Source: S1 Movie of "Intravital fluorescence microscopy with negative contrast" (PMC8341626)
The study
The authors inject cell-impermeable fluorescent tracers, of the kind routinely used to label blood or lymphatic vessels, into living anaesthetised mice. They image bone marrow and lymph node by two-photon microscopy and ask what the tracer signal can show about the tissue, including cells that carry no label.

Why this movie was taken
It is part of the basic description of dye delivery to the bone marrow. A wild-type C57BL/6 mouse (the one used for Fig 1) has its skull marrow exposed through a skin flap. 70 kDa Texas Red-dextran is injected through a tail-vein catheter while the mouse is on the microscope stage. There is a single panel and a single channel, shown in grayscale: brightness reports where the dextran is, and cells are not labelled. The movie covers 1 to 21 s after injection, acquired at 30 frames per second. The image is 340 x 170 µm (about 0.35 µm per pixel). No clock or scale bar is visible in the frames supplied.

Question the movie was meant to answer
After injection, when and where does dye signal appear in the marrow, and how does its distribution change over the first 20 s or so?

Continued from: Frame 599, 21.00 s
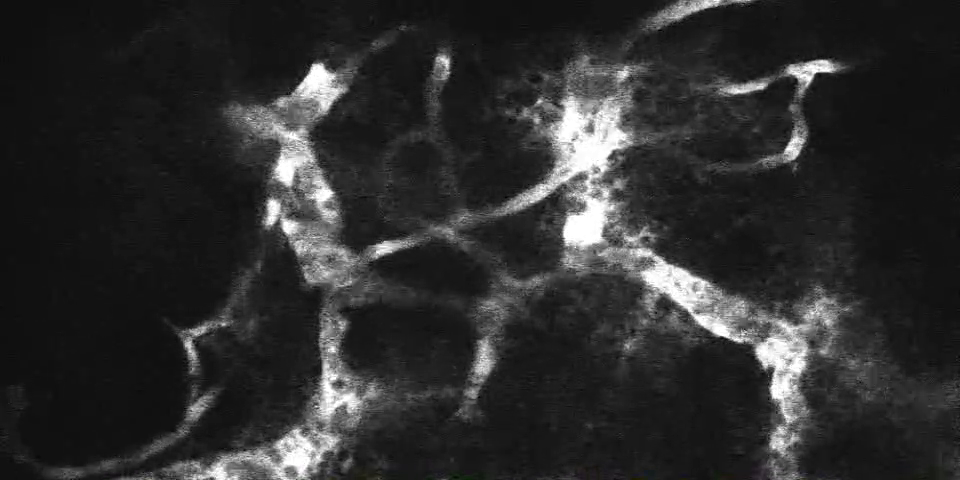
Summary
Marrow arterioles feed thin capillaries that empty into wide, slow sinusoids, whose walls are known from other work to be leaky. Texas Red-dextran shows where plasma goes, and cells exclude it. The marrow was almost dark at 1.00 s. Dextran entered the probable arteriole, 5–8 µm wide, near 1.1 s and nearby capillary-like branches by 1.4 s. The broad sinusoid was faint by 1.5 s and strong by 2.5 s, while sinusoids at the lower left began near 2.5 s and filled until about 7 s. A second, larger rise reached the arteriole by 4.55 s, the upstream part of the broad sinusoid from 4.8 s and its descending limb by 5.5 s. Both waves advanced through the sinusoids at roughly 0.1–0.2 mm/s, matching reported sinusoidal red-cell speeds (PMC7156750). Signal then fell unevenly and levelled off by about 12 s, as dextran presumably mixed through the blood.

Meanwhile, a mesh around rounded dark gaps formed beside several vessels. It emerged beside the tributary by about 7 s and then grew steadily on both sides of the arteriole's bend, below the broad sinusoid, inside the capillary loop and at the lower left. Beside the bend it reached roughly 8–14 µm from the vessel edges by 21 s. Dextran is probably leaking around unlabelled resident cells.

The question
The movie answers the vascular part clearly. Dye appears first in the arteriole near 1.1 s, then in capillaries, then in sinusoids, with wide vessels filling well by 2.74 s and most fully by about 7 s. After about 12 s, vessel signal is roughly steady. A short link between the two wide vessels is an exception, still filling slowly at its tip near 20 s.

It also shows where dye goes next. From about 7 s, signal spreads beyond sharp lumens around fixed, cell-sized gaps, while much of the marrow stays dark. The vessels fade and then hold level as the mesh grows, so a new pulse or a change of gain cannot explain it. The study's companion FITC-dextran recording shows a similar spread over one minute with level vessels. Leakage is therefore the best reading, but no wall is labelled, and small focus shifts or out-of-focus vessels could contribute in places, such as the haze beyond the broad sinusoid. Vessel identities are inferred from calibre and filling order.

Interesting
Leakage is patchy. Mesh gathers beside some sinusoids, whereas the arteriole's middle stretch and several narrow vessels keep sharp edges. In healthy marrow, Nestin-positive vessels rich in Sca-1 are less permeable than others (PMC5598545), so local differences in endothelial permeability could explain this, although tissue packing, depth or injury from exposing the marrow might too. I am moderately confident. Labelling the endothelium, taking z-stacks and comparing dextran sizes would test it.

Plasma streams stay poorly mixed. A bright wall-side band persists in the broad sinusoid from 2.74 s to beyond 12 s, even after the early bolus has passed, and a dark patch keeps its place in the second wide vessel to the end. Laminar inflow from separate tributaries, or red cells crowding elsewhere in the lumen, could sustain them. I am fairly sure of the pattern, less of the cause. Labelled red cells and faster line scans would separate these.

Dextran arrives in two steps. A recirculated bolus should return smaller and more spread out, yet the second rise is the larger, so uneven or continued injection is probably the better guess; early recirculation is not excluded. A timed pump injection, with simultaneous recording from a large artery, would decide.

